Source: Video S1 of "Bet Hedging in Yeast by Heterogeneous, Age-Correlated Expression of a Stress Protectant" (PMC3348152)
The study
The authors built a high-throughput microscopy assay that follows many thousands of small colonies of genetically identical Saccharomyces cerevisiae, and use it to measure growth rate, protein expression and survival of stress.

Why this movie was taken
It shows a typical field of the basic growth assay. Cells in logarithmic growth were plated at low density in liquid medium on a concanavalin A-coated, glass-bottomed multi-well plate at 30°C and imaged in bright field with a 10× objective, one image per hour. No heat shock is described for this movie. The strain is not stated. Left: raw bright-field images. Right: the same field with the output of custom software that outlines each microcolony and follows its area over time. Coloured patches mark tracked objects and number labels appear to be their identifiers; the colours are not fluorescence. The software stops tracking colonies that touch one another or the edge of the field. No clock or scale bar is visible.

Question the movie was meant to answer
How does the area of each microcolony change over time, and how do colonies in one field compare?

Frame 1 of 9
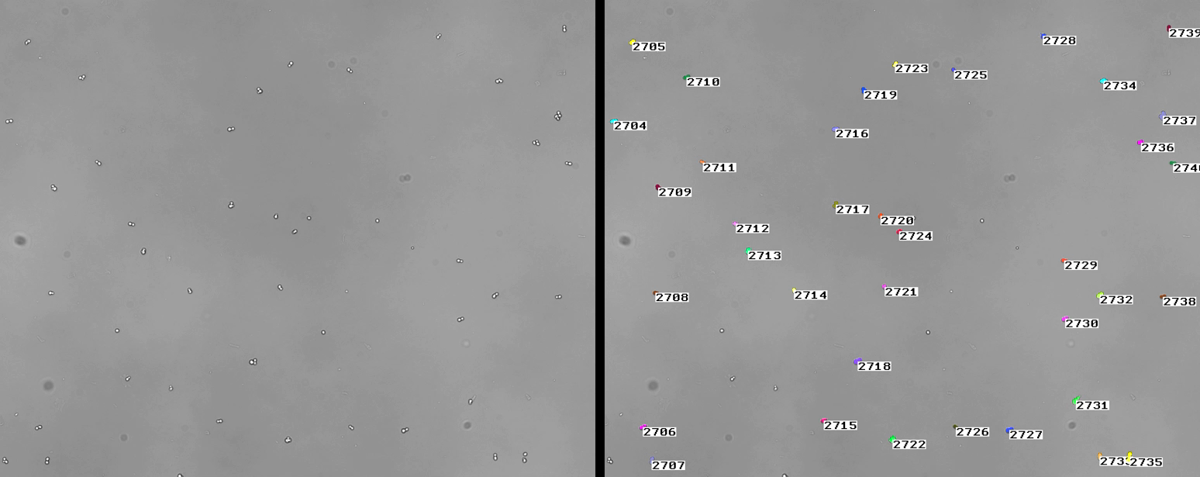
Each speck is a founder of a future clone: one budding yeast cell, a mother with her bud, or a small cluster. A yeast cell grows mainly by pushing new wall and membrane into a bud, which receives a nucleus and separates as a daughter, and both cells then bud again. Concanavalin A binds mannose residues of cell-wall glycoproteins [PMC7876269] and holds the cells on the glass, so descendants should stay beside their founder and form a microcolony. In rich medium at 30°C, laboratory strains typically double in about 90 minutes, though the strain and medium here are not given. While a colony stays fairly flat, its area approximates its biomass, so the rise in log area over time gives a growth rate for each lineage. Because the cells are genetically identical and share a well, differences in rate would mostly point to non-genetic causes such as age, metabolic or expression state.

The population is now at its sparse starting point, with a few dozen founders well separated and room to expand. Many are doublets, as expected of cells taken from logarithmic growth, while a few are single round cells. 2718 already has three lobes, and 2737, the largest founder, is a cluster of four or five. Starting area therefore reflects cell number and cell-cycle stage, and one frame cannot show who is growing.

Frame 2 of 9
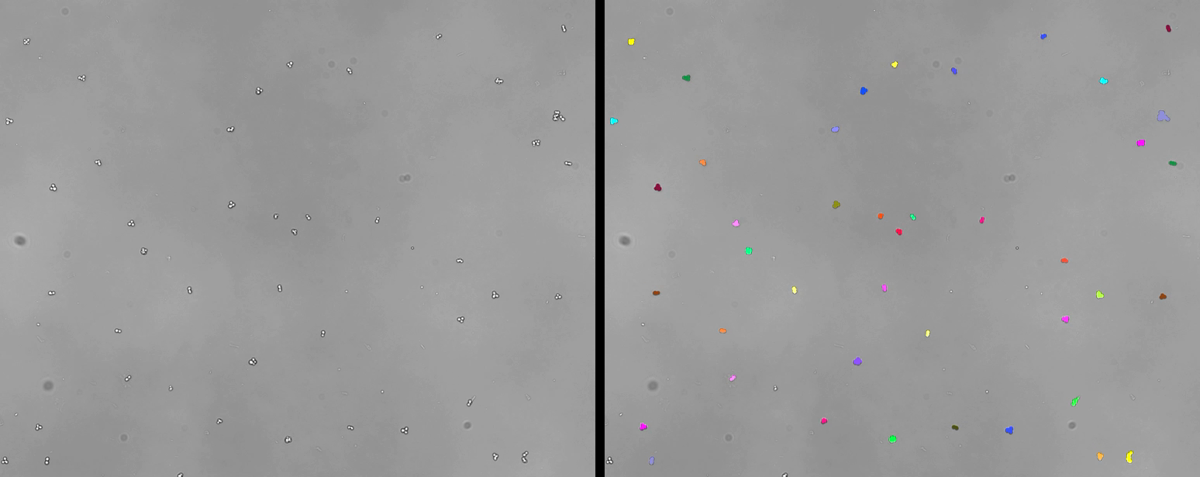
Most founders have resumed budding on the glass. Within the hour, many doublets have become compact three- or four-lobed clusters: 2712 and 2723 go from two lobes to three, the third lobes of 2710 and 2717 stand out more clearly, and 2713 looks four-lobed. The cells stay where they were, as expected if concanavalin A holds their walls. A third lobe probably means one partner has budded before the other. In budding yeast, the larger mother usually passes Start, the G1 commitment step, soon after division, while her smaller daughter spends longer in G1 [PMC2756959]. Individual cells cannot be identified as mother or daughter here.

Single founders bud too. Five small objects newly picked up by the software were already present, so they are founders rather than arrivals. Four of them were single round cells an hour ago, including the ones beside 2720 and right of centre, and each now carries a bud.

Progress is uneven: 2714 and 2721 still look two-lobed, and 2720 remains small. An asynchronous culture would produce this even if all lineages grew equally fast, so one interval cannot separate cell-cycle phase from growth rate.

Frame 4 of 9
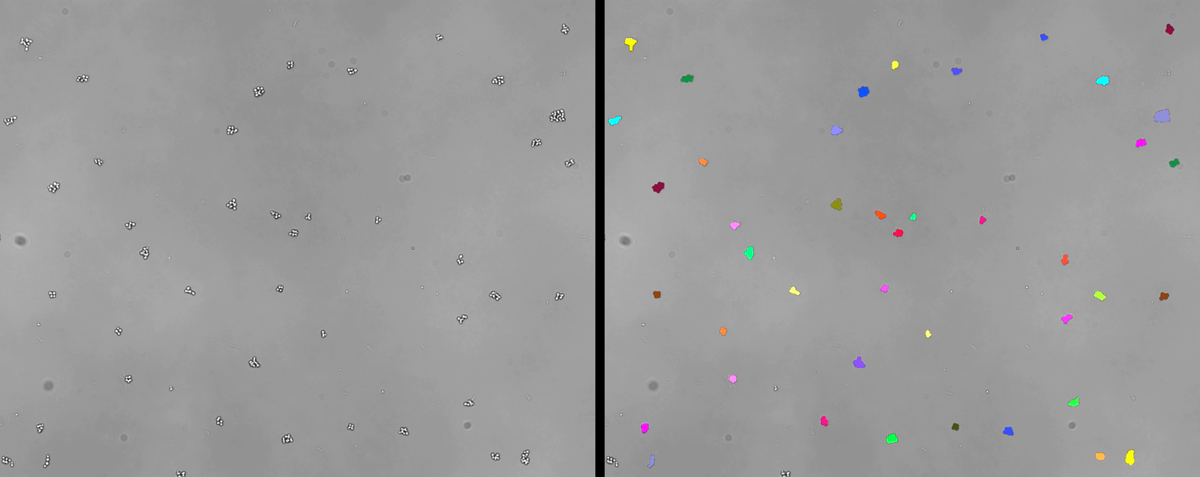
The lineages are now in sustained exponential growth: over these two hours most clusters roughly doubled their area by adding cells at their rims. Three-lobed founders have become knobbly groups of perhaps six to eight lobes, and a doublet has become a compact block of four. No clusters have merged and all remain beside their founders, so each area still belongs to one clone.

Clone shape probably reflects where each cell buds: some clusters are round, while others form bent or elongated rows. Axial or bipolar budding patterns could contribute, but the strain's pattern is unknown. The largest starting cluster has filled its internal gaps, so its outlined area probably understates its growth.

Differences are widening. Some doublets have gained only a lobe or so, and one tiny untracked speck has not visibly grown; it could be an arrested or dead cell, or debris. Small founders can also lag simply because of cell-cycle phase, so slow lineages are not yet established.

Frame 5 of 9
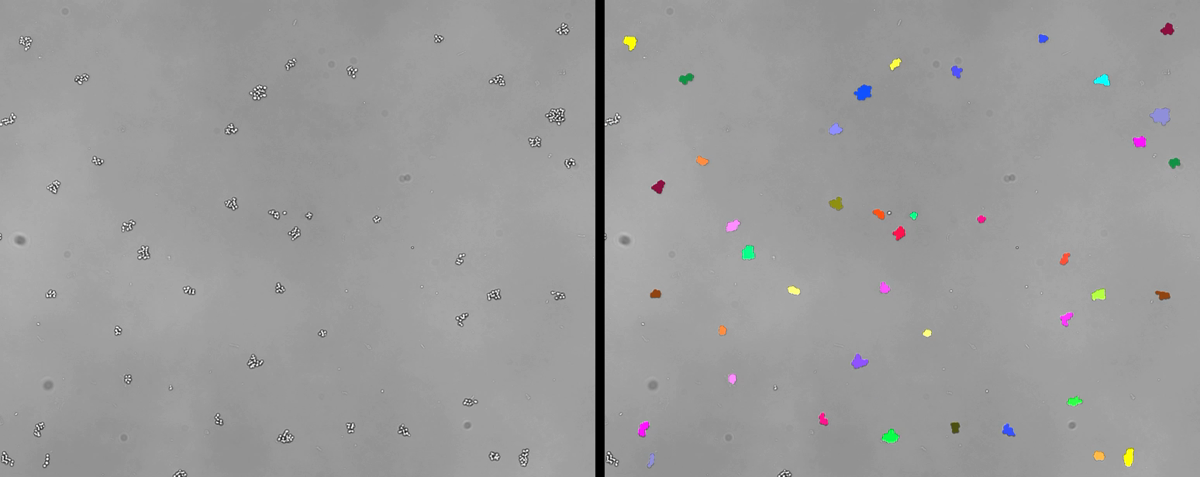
The clones keep adding cells by budding, but their gains in area over this hour are uneven. A typical clone grows by almost half. The large compact clone near the upper centre pushes new lobes out around its rim and roughly doubles its area. Others add only a lobe or two, and the small clone right of centre gains about a fifth. Uneven division timing could explain this, since one round of budding adds a large fraction to a small clone, so slow growth still needs support from later hours. The thin clone near the lower-left corner is now a row of four cells, its smallest end cell having become distinct, but gains little otherwise.

Cells also shift against one another as they grow. One three-armed cluster has become a compact oval, probably because new buds filled its gaps and pushed cells together, so area and biomass need not rise in exact step. In the central group, one cell now lies just outside its neighbouring clone's outline, perhaps a daughter that separated, though an incoming cell is possible.

The clone at the left edge is still growing but has lost its tracking as it reaches the border. The tiny untracked speck remains unchanged, consistent with a non-dividing cell or debris.

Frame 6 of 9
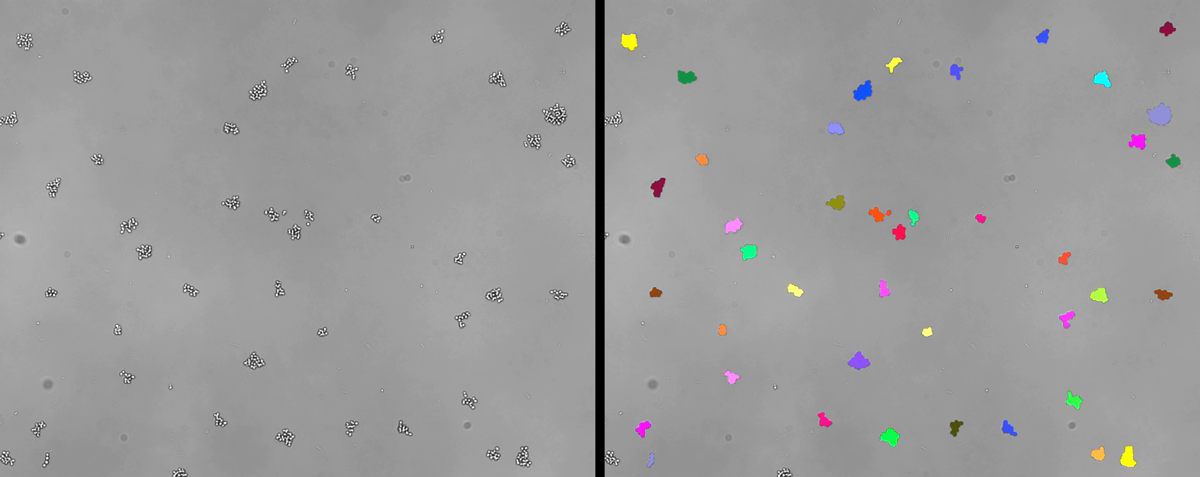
The clones remain in exponential growth, again enlarging by almost half in a typical case, and new buds are reshaping them in two ways. Some send lobes outward: the compact oval near the lower left becomes three-armed, and a blocky clone near the lower edge gains projecting arms. Others fill in, as when the V-shaped clone below centre closes its notch and becomes a triangle. Both probably reflect where buds emerge and how neighbouring cells push one another.

In the central group, the smallest clone more than doubles in outlined area, helped by a cell that now sits just below its main body, probably a daughter that has come loose. This late surge suggests that division timing contributes to unevenness between hours. The separate cell beside its neighbour has become two-lobed, so it is alive and budding. The software now counts it with that clone, so part of the clone's area gain is inclusion of existing cells; its parentage remains unresolved.

The small clone right of centre grows by roughly a third, only a little below the typical gain, which gives no strong case for slow growth. The thin clone near the lower-left corner is still four cells, with its end cells filling out. The untracked speck remains unchanged.

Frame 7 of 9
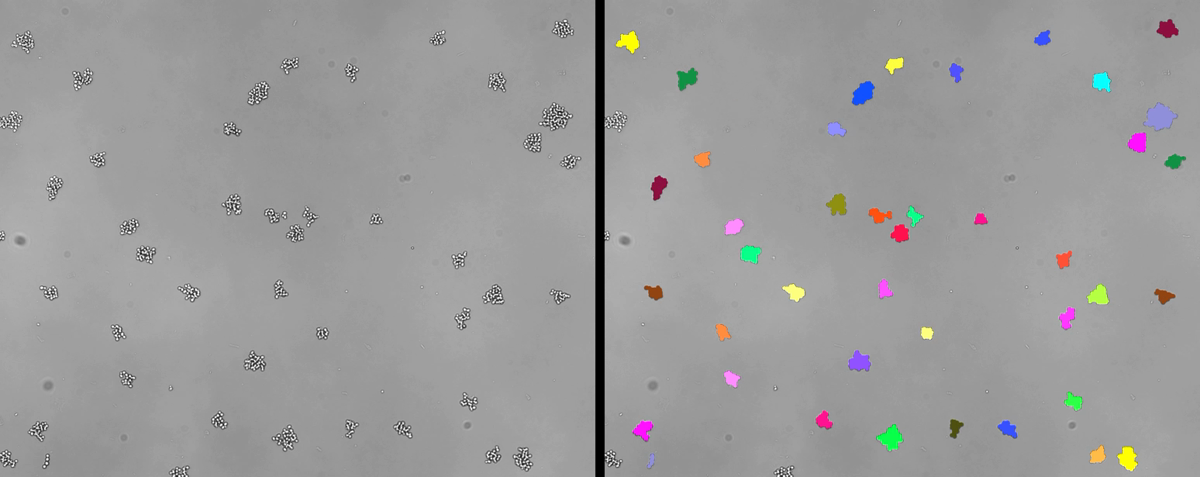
The clones continue exponential growth by budding, with no sign that the field as a whole is slowing. Gains remain uneven: the clone just left of the central group pushes out several new lobes and gains roughly two-thirds of its area, while the small forked clone near the lower edge adds only modestly. The triangular clone below centre broadens into a block as its sides fill, and the bent clone to its lower left thickens into a compact patch. New buds probably occupy gaps and push older cells apart.

The small clone right of centre enlarges by about 60%, so its smaller earlier gains did not mark a lasting arrest; division timing may explain much of its lag. The thin clone at the lower left is different: the same four cells still lie in their row and no new bud shows. Both cells of the original doublet budded once, their daughters reached full size, and then all four stopped producing visible buds while neighbours kept dividing. A shared arrest or a very long cycle fits this, and the frames do not show which or why. The untracked two-lobed speck is still unchanged.

Near the right edge, the largest clone and its neighbour have nearly closed their gap. Contact would end separate tracking without meaning that either had stopped growing.

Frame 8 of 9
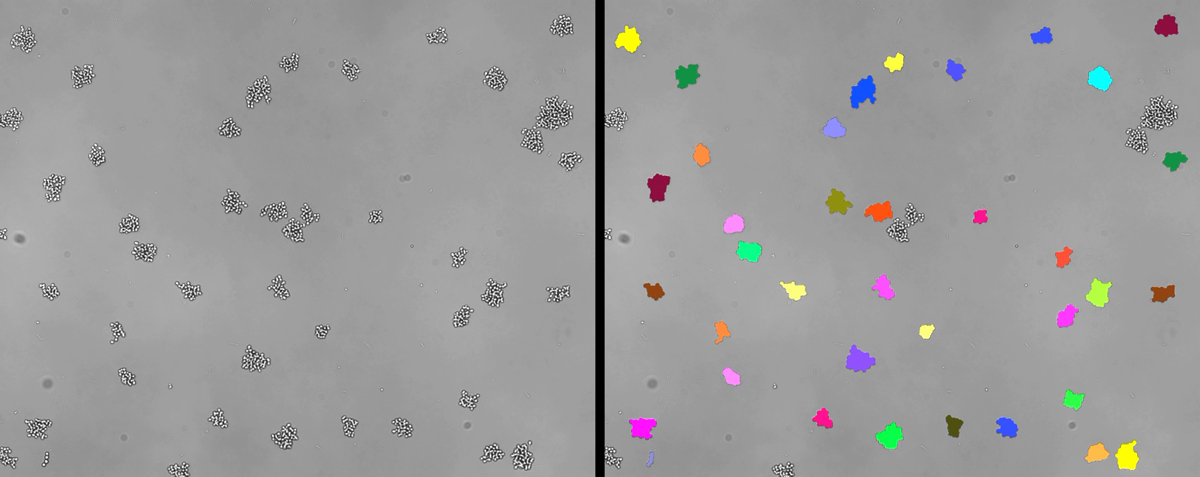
Most clones are still adding cells by budding, and neighbours have now grown into one another's space. The largest clone near the right edge meets its neighbour through a narrow bridge of cells, and two of the central clones also touch. Both pairs lose tracking while their cells remain in place, so this marks the end of separable lineage areas and not arrest or death. The third central clone remains tracked and enlarges clearly, absorbing the small group that had grown from the separate cell beside it. This loss could bias the measured set, since large or closely spaced clones drop out first.

Elsewhere, the forked clone at the upper right of centre fills into a broader patch, and the small clone right of centre gains about 40%, now keeping pace with the typical clone.

Toward the lower left, one small clone stretches into a tail of cells and the clone just below it becomes a narrower oval. Both still gain about a quarter in area, so these are changes in packing and not losses, though the gain is below the typical 43% or so. The thin clone near the lower-left corner again consists of the same four cells in a row, with none lost and no bud visible. That fits a cell-cycle arrest or very slow growth, and no longer suggests detachment.

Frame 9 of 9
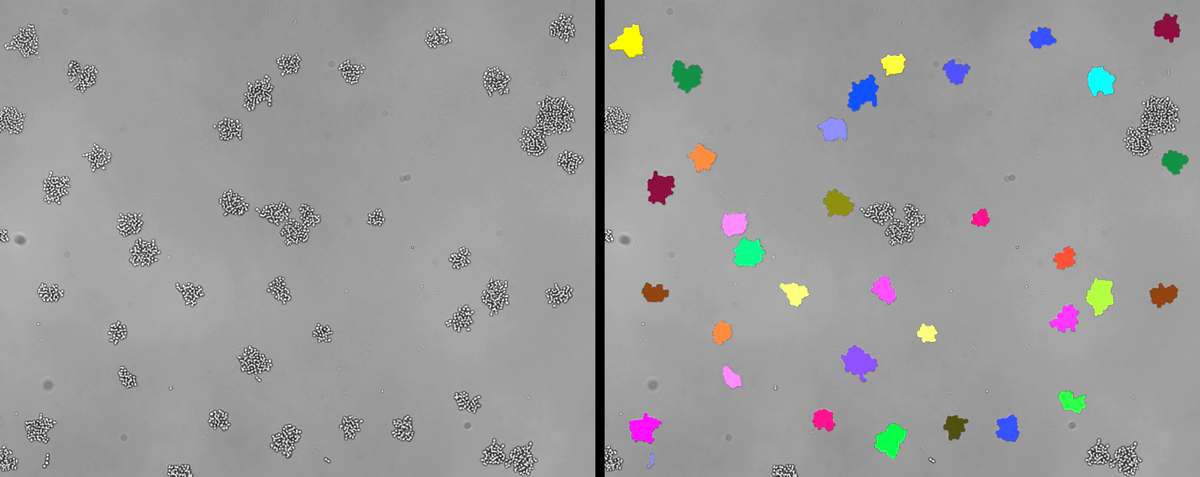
Budding continues to enlarge most clones in this last hour, by almost half in a typical case, with no field-wide slowdown. The clone at the upper left of the central region pushes lobes out on several sides and becomes star-shaped, while the large clone below centre has a short tail of cells that is nearly separate from its main body.

The small tailed clone toward the lower left becomes a compact oval and gains more than half its area. Cells probably repacked as new buds filled gaps, so a narrow outline need not mean lost biomass. Its neighbour just below stays narrow but still gains about a quarter. The thin clone near the lower-left corner remains four cells without a visible bud, the field's clearest case of a lineage that divided and then stopped.

The third central clone and the lower-right pair now lose tracking as neighbours meet, though their cells persist. A tiny doublet newly appears near the lower edge, probably a detached cell and its bud that settled, so attachment is not perfect.

Final areas of the still separable growing clones span about threefold, but they combine founder size, division timing and growth rate; only each lineage's log-area slope over several hours can begin to separate these.

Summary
Each budding yeast founder grows by pushing out buds that become daughters, which then bud themselves. Concanavalin A binds mannose residues in wall glycoproteins [PMC7876269], keeping relatives together as a microcolony. At 0 h (frame 1), most founders were single cells, doublets or small clusters. Many had gained a lobe by 1 h, including four single founders that had each budded, and clear multicellular clumps had formed by 3 h (frame 4). Total cell area rose about 1.3-fold per hour over the first two hours and a steady 1.4- to 1.5-fold from 3 h to 8 h (frames 4–9), with no field-wide slowdown. Separable growing clones enlarged 12- to 24-fold, or about one area doubling every two hours; flattened area may understate biomass. Gains were uneven from hour to hour, probably because buds arose at different times and cells repacked as they pushed one another, changing elongated clones into compact ones and back. Clones began touching at 7 h (frame 8), and more met by 8 h. Their cells remained, although separate tracking ended. One thin clone divided once and then stayed at four cells, and one two-lobed speck never changed.

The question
The movie answers this for area growth in one field. Measured clone by clone from 1 h to 8 h, log area rises nearly linearly in 33 separable growing colonies, with area doubling times of about 1.7 to 2.2 h and a median of 1.9 h. Final areas span about threefold. Founder size contributes most: starting and final log areas correlate at about 0.8, and starting size varies more than the fold gain. Clones that grew faster early were not detectably faster late, so much of the hourly unevenness is probably division timing and outline error, although 33 clones could hide a weak persistent difference. The small clone right of centre began as one cell, was the slowest of the growing set (about 2.2 h), and still enlarged 13-fold. The thin lower-left clone is the clear exception, only doubling in eight hours. One field is too small to define the distribution of growth rates, and merging removes some clones late (frames 8–9), including the largest.

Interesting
1. In the thin lower-left clone, a doublet changed little for two hours (frames 1–3), each of its two cells then budded outward to make a row of four (frames 4–5), and no further bud appeared through frame 9. All four cells remained, so detachment does not explain it. That all four stopped suggests a state shared by the lineage, but arrest, very slow cycling and death look alike here. In similar assays of other isogenic yeast cultures, slow-growing cells usually make up a few percent of colonies, and mitochondrial membrane potential has been linked to such variation [PMC7876269]. Longer imaging with viability and membrane-potential dyes, then testing respiratory growth of the recovered cells, would separate arrest, death and a petite mutation.

2. A two-lobed speck, lower left of centre, stays put and unchanged from frame 1 to frame 9. It could be a dead, quiescent or arrested cell with a bud, though debris remains possible. I am fairly sure it does not grow, but unsure that it is a cell. Viability and DNA stains, then fresh medium, could test this.

3. Clones differ in shape and reshape as they grow, some branching and others filling in. Haploids bud axially and diploids bipolarly, and in simulations bipolar colonies spread more sparsely when nutrients are limited, but with little advantage in rich conditions [PMC5697893]. Bud-site choice, mother–daughter separation and adhesion could all contribute here. The reshaping is clear; the mechanism is a guess. Comparing axial and bipolar budding strains, bud-site mutants such as *bud1*/*rsr1*, and different concanavalin A densities would test it, including whether shape biases area-based rates.

